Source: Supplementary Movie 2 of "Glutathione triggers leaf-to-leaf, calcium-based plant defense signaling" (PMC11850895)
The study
The authors wound one leaf of an Arabidopsis plant, or apply small molecules such as glutathione or glutamate to its cut edge, and examine calcium, jasmonate hormones and defence genes in other, undamaged leaves. They compare plants with a normal background to mutants, including the glutathione-deficient pad2-1.

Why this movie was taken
It is the normal-background reference for a companion movie of pad2-1. Leaf 1 is cut with scissors and leaf 6 (label L6), which shares direct vascular connections with leaf 1, is filmed. Leaf 1 is not labelled in the frame. The plant, about three weeks old and grown on a plate, expresses the cytosolic calcium sensor GCaMP3 (brighter when calcium rises; shown in green, with the brightest areas yellow). Single panel, epifluorescence stereomicroscope, one image every 2 s; the printed clock runs from 0 to 300 s, with 0 s being the cut in the matching figure. No scale bar is visible in the frames.

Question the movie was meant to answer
Does calcium change in leaf 6 after leaf 1 is wounded and, if so, when, where and how strongly?

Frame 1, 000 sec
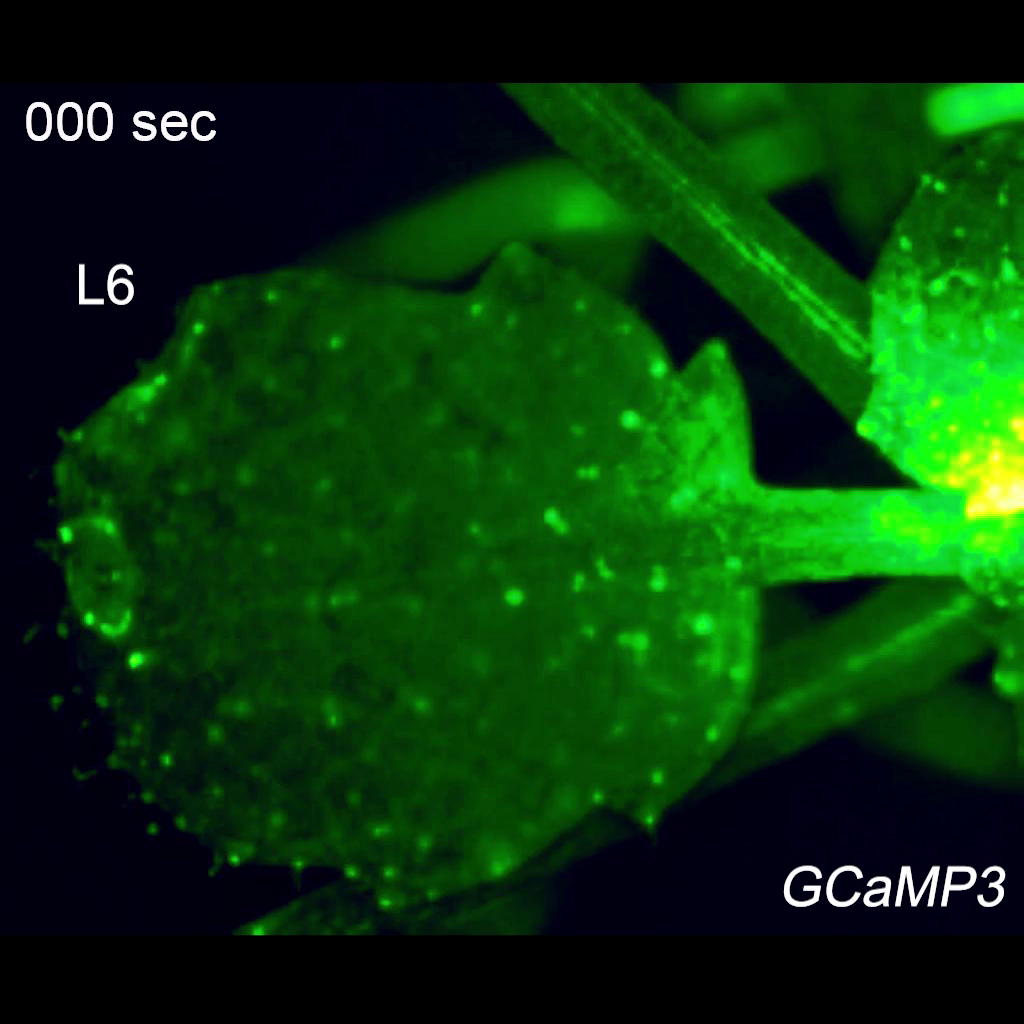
Leaf 6 is an undamaged leaf joined by its petiole to the shoot centre, where its vascular strands run into those serving leaf 1. In other Arabidopsis work, wounding leaks glutamate and changes pressure in the vasculature. Calcium and electrical signals that depend on glutamate receptor-like channels (GLR3.3 and GLR3.6) then travel along phloem and xylem-associated cells to connected leaves, where they help switch on jasmonate synthesis and defence. Cutting leaf 1 tests whether that signal reaches leaf 6 in a plant with normal glutathione; GCaMP3 reports it as cytosolic calcium rising.

At 0 s, leaf 6 looks at rest: its blade is uniformly dim and neither the midrib nor the side veins stand out, so no wave has visibly entered it. Scattered bright cells or small structures, some at the margin, are probably local differences in sensor level, autofluorescence or calcium. The petiole base and the young tissue at the shoot centre are much brighter, probably because small, cytoplasm-rich cells hold more sensor per area, though higher resting calcium is possible. Paired bright strands, probably vascular, run along a neighbouring petiole; one frame cannot tell an early wound response from steady sensor signal. This frame is therefore the baseline for leaf 6.

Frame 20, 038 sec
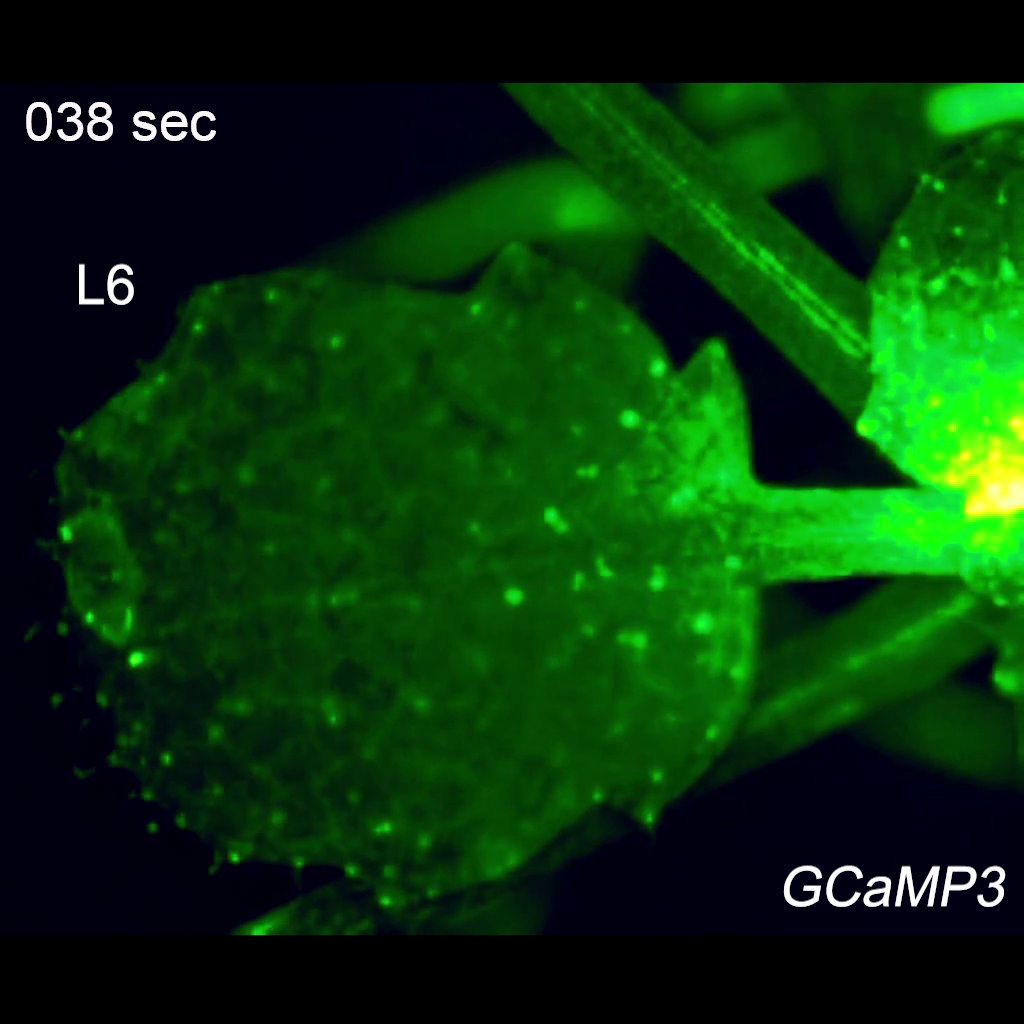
Leaf 6 has still not mounted a visible wound response at 38 s on the printed clock. No bright front has entered its blade, and its midrib and side veins have not lit up. If leaf 1 was already cut at 0 s, any signal is probably still travelling through the shoot or is too weak to show here; the cut may also not have happened yet. The petiole base brightens by only about 3% over the first 20 s, too little to call an arriving wave.

Meanwhile, several patches of cells near the leaf tip and margin grow dimmer, including those around the oval structure at the tip. They hold steady for about 12 s and then fall gradually, losing roughly a fifth of their signal by 38 s, while mid-blade tissue and neighbouring bright spots lose only a few percent. Bleaching, which should dim them all, is therefore an unlikely explanation. These patches were probably local calcium rises already under way at 0 s, now falling as pumps and exchangers clear the cytosol. Some bright margin sites were thus probably transient calcium, not fixed sensor or autofluorescence. Their trigger is unknown; spontaneous activity or handling is possible.

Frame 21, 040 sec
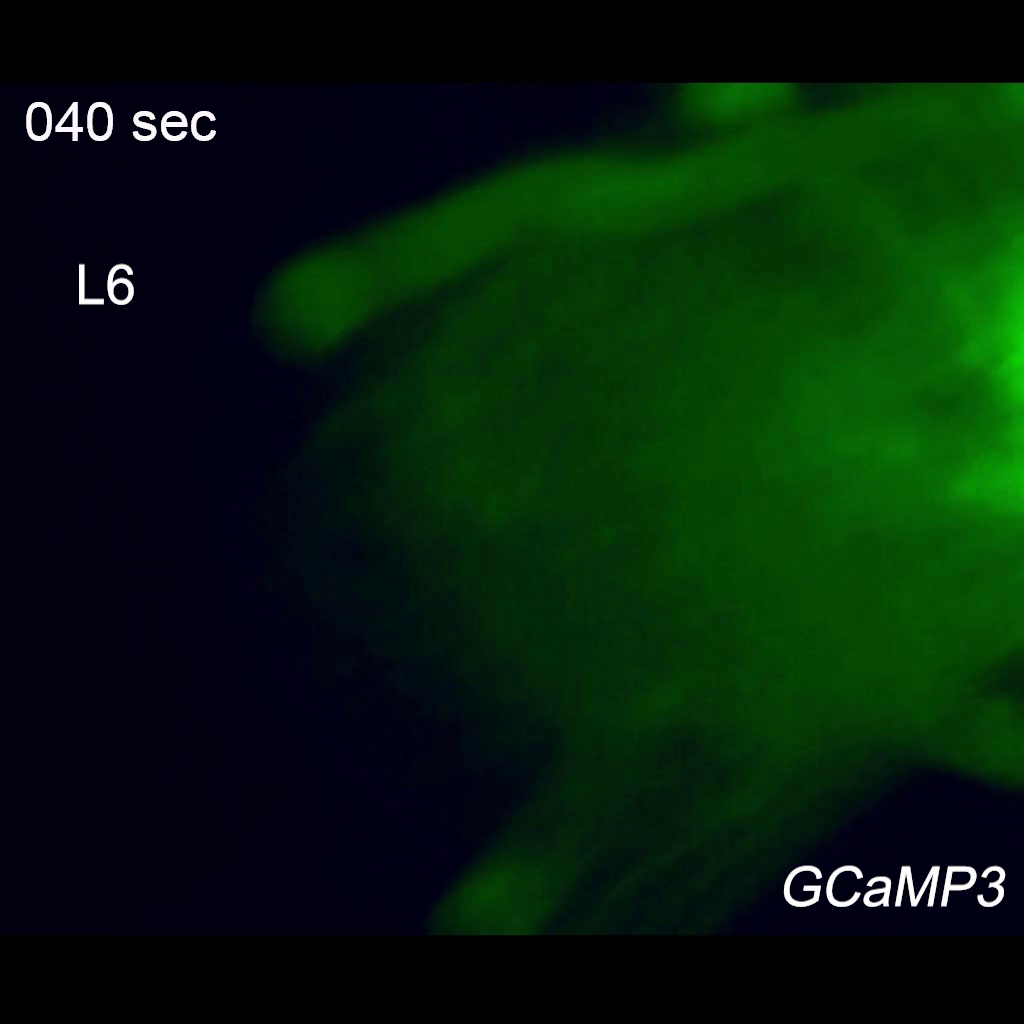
The whole shoot is mechanically displaced between two successive images: leaf 6, its petiole and the neighbouring petioles shift together and leave the focal plane. Calcium signalling or growth could not move the organs this far, this fast, so an outside force is acting on the plant, probably the scissors closing on leaf 1, although the cut itself is not visible. The blade's dimmer, smoother GCaMP3 signal and the loss of its bright spots come from defocus, and cannot be read as falling calcium.

If this is the cut, leaf 6 was unwounded until now, its quiet veins were a true pre-wound baseline, and travel delay should be counted from about 40 s. The printed clock alone cannot settle this, but the study's two other films of leaf 6 after cutting leaf 1 show a similar brief disturbance at about 30-36 s, before their vein waves, which favours the cut over a chance bump. In other work, touch or bending alone raises plant calcium, so some early response, once focus returns, could be mechanical rather than vascular.

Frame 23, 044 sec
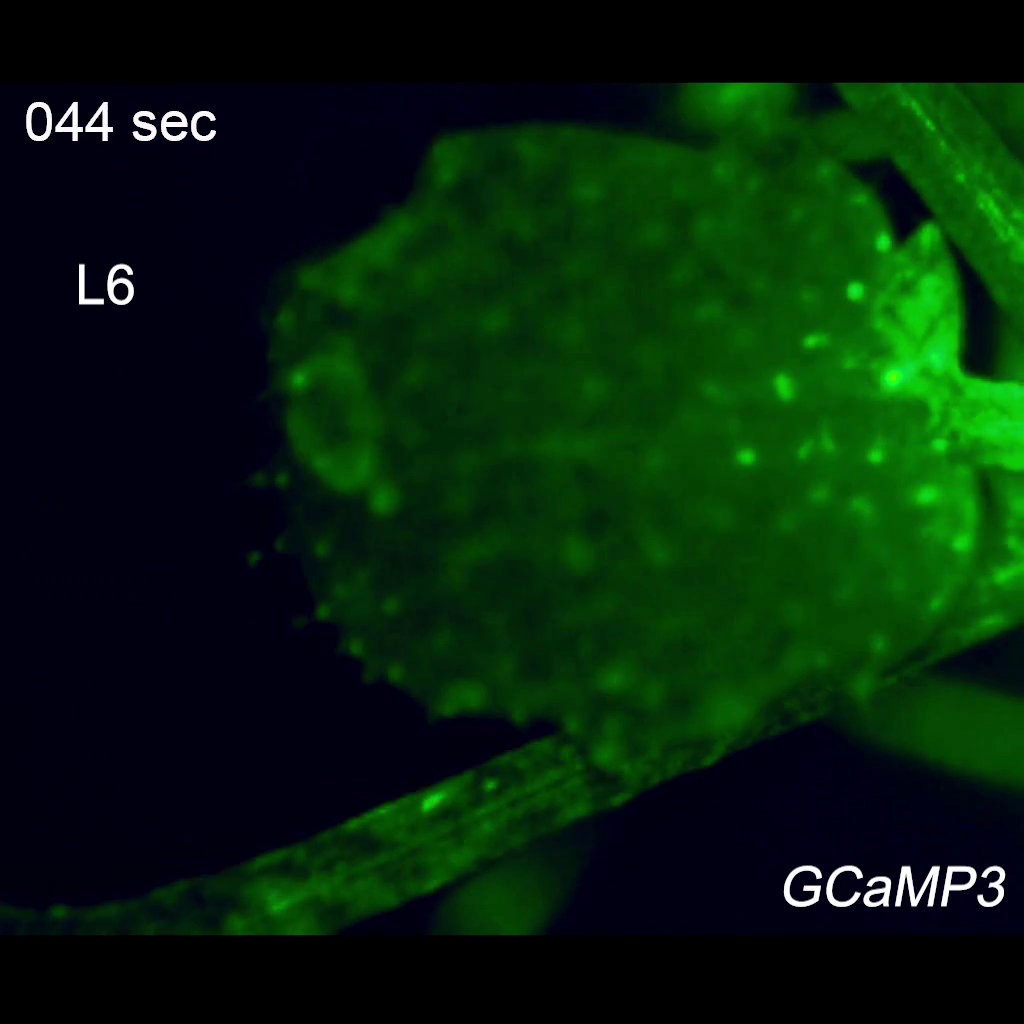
Leaf 6 is let go by the outside force and comes to rest undamaged but in a new position, with no wound wave yet visible in its blade. By 44 s it lies more than a third of a blade length from where it started, shifted mainly toward its petiole, so most of the petiole and the shoot centre have left the view and more of the petiole passing beneath it is exposed. The 42 s image repeats the 40 s one, so how long the shoot was held cannot be told. A brief pull that leaves the shoot rearranged strengthens the case that leaf 1 was being handled, and probably cut, at about 40 s.

The blade is still dim and its tip remains soft in focus, with at most a faint trace of midrib, so the displacement has not visibly raised calcium across the leaf, although blur could have hidden a brief rise. If leaf 1 has just been cut, a vascular signal may simply still be in transit. The basal tissue is bright, but it was at baseline too, so this alone does not show arrival.

Discrete spots sharpen near the blade base, and others project beyond the margin; some are probably trichomes, which refines the earlier reading of these spots. In other work, Arabidopsis trichomes sense touch and trigger calcium waves (PMC8904797); none is visible spreading here.

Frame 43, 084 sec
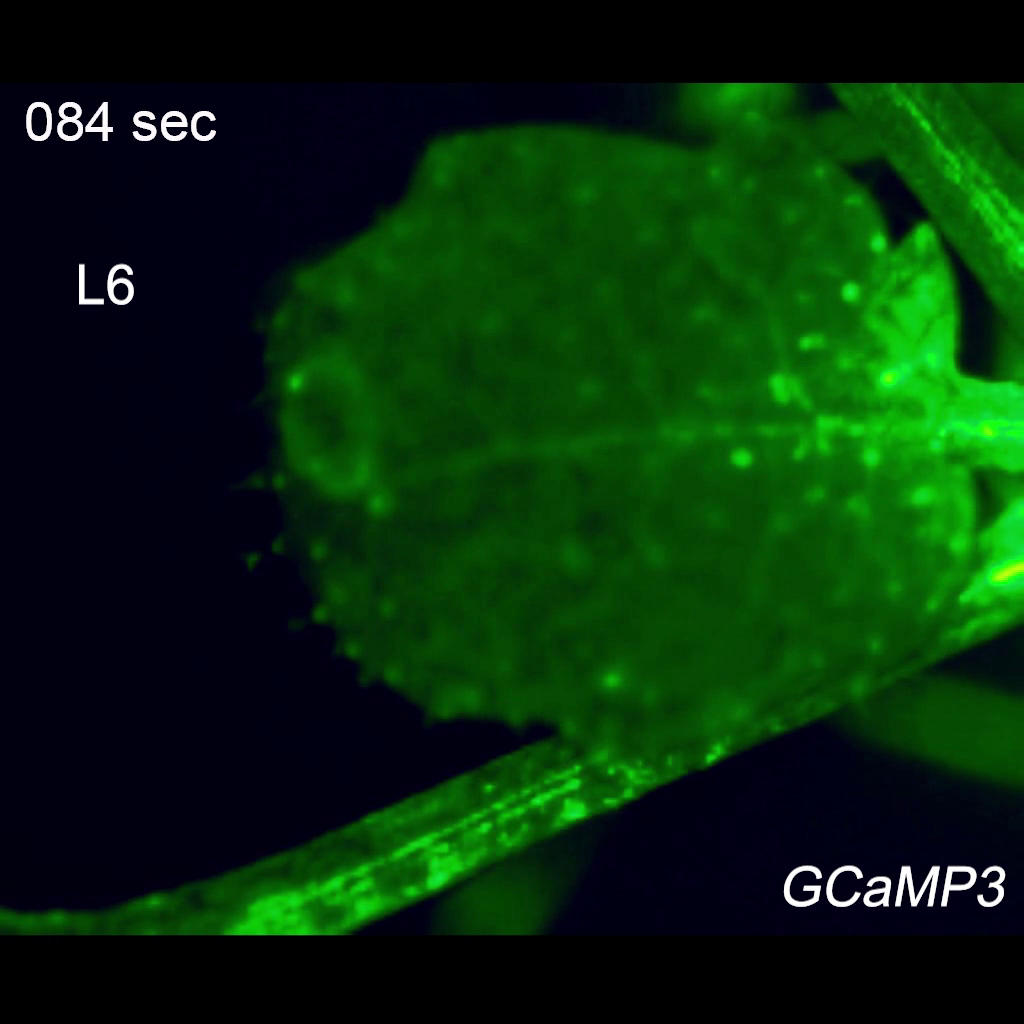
The wound signal has now reached leaf 6 and is travelling out along its midrib. Calcium rises first in the petiole and blade base, from about 66 s. By 78 s GCaMP3 marks the basal midrib, and by 84 s a thin line nears the tip, with a faint side vein near the base. Most of the blade stays dim, so the response is still largely confined to cells in or beside the vein.

The petiole passing beneath leaf 6 responds earlier: its paired vascular strands brighten from about 50 s, then patches of cells on its flank by 78 s. It could belong to leaf 1, though nothing identifies it.

The delay of roughly 25-30 s after the disturbance at 40 s, and the base-to-tip spread along veins, favour a vascular signal over a direct touch response and support a cut near 40 s. In other work, wave speed along veins matches bulk flow of a dye, as if GLR-activating amino acids were carried in the vasculature (PMC9586480), and glutathione is another proposed vascular messenger (PMC12411437). Such a cue opening calcium channels, perhaps with pressure or electrical changes, probably drives this entry, but the movie cannot tell glutamate from glutathione.

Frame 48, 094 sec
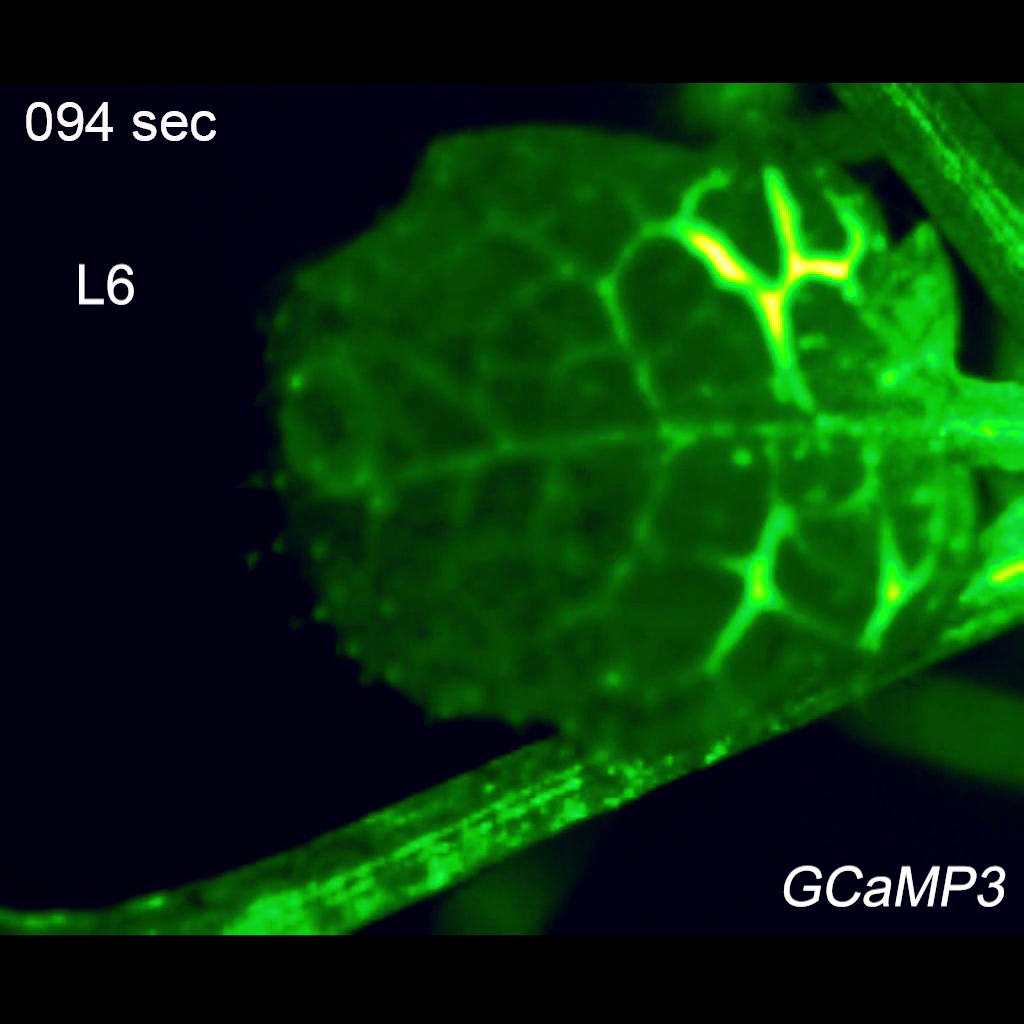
Leaf 6 now carries the wound response from its midrib into its side veins, where calcium rises steeply. A basal side vein strengthens by 86 s, its branches light up by 88 s, and those on the opposite half follow by about 90 s, more weakly. By 94 s GCaMP3 also faintly marks the looping vein network toward the tip, while the areoles between veins stay mostly dim.

The strongest calcium lies partway along the basal side veins and at their forks, not in the midrib. Simple dilution of calcium from the midrib would not produce this, so cells along these veins are probably generating their own influx, perhaps through GLR channels opened by arriving glutamate or an electrical or pressure change. The thicker midrib may, however, hide part of its signal. The brightest veins also broaden, suggesting recruitment of bundle-sheath or adjacent mesophyll cells, although glow may contribute. The near-identical 90 and 92 s images limit how finely the rise can be timed.

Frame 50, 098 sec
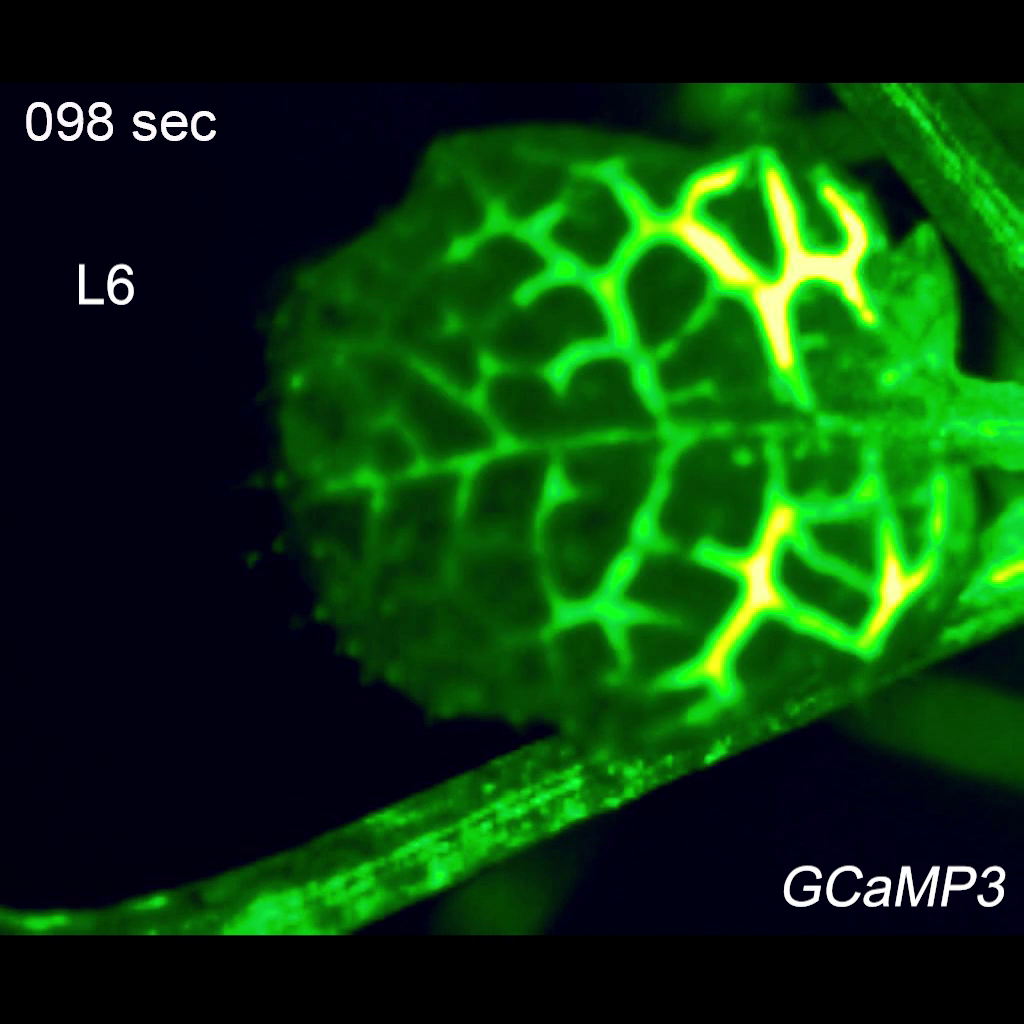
Leaf 6 is now amplifying the wound response through most of its vein network, in a broadly base-to-tip order. Basal side veins that were already active rise further. Mid-blade side veins, only faintly marked at 94 s, brighten steeply by 96 s, and by 98 s GCaMP3 fills their cross-links and short blind-ending veinlets. Veins near the tip are only starting to respond.

The basal midrib hardly changes, whereas the distal midrib nearly doubles its signal between 94 and 98 s. In the basal half the steep rise starts partway along the side veins and spreads both toward the margin and back toward the midrib, and some segments brighten separately before joining within 2 s. This strengthens the case for local calcium influx along each vein rather than calcium spreading out from the midrib. The earlier faint signal followed by a steep rise suggests that an arriving cue, perhaps glutamate or glutathione, electrical or pressure-borne, crosses a threshold and opens channels such as GLRs, but the movie cannot identify it.

Areoles stay dim, so the mesophyll is still largely unrecruited. The basal veins look saturated, so their peak and apparent widening cannot be measured reliably.

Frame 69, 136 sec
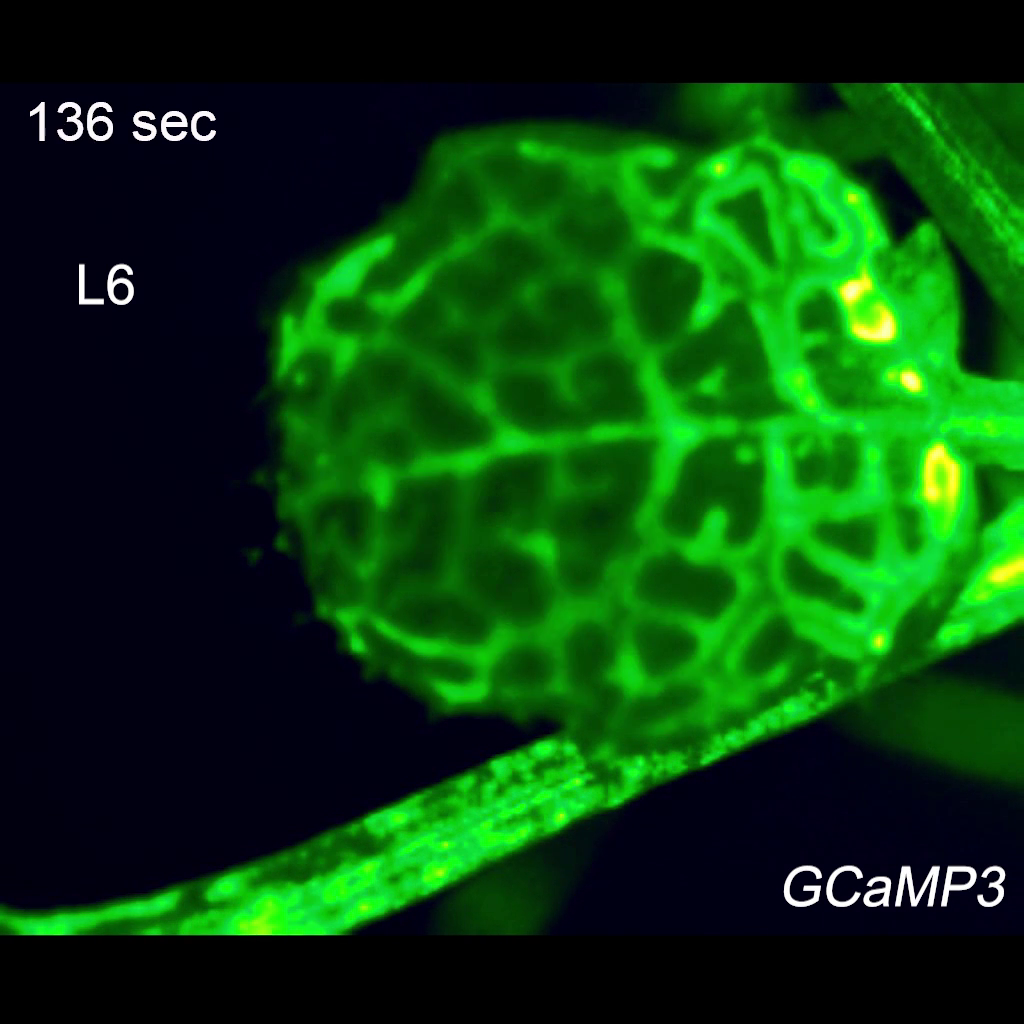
Leaf 6 completes its vein-wide wound response and then begins to clear calcium. The wave reaches the tip and margin veins by about 106-110 s, roughly 70 s after the probable cut. Side veins peak at about 106-110 s in the basal half and mid-blade and at about 116-120 s toward the tip, then dim through 136 s as pumps and exchangers probably outpace a shrinking influx. Because the veins fade with focus steady, this is a genuine transient.

Clearance follows arrival order only in part. Fine mid-blade veins and the distal midrib fade strongly, while marginal segments near the tip, which fired late, are still high. Basal side veins fired first yet keep more signal, and the basal midrib never falls but climbs slowly. Two very bright patches beside the petiole junction are late responders: they light up from about 98 s, peak near 120 s and are already falling, as a third starts beside them at about 134 s. Cells at the base therefore probably receive or sustain influx for longer.

Basal veins now have brighter flanks than cores, and their bands encroach on the areoles. This suggests that the response is moving outward into bundle-sheath or nearby mesophyll cells as the vein core recovers, though the display scale may exaggerate the edges. Central areoles remain dim. The petiole below leaf 6 intensifies late in patches, so its response is still developing while most of the blade recovers.

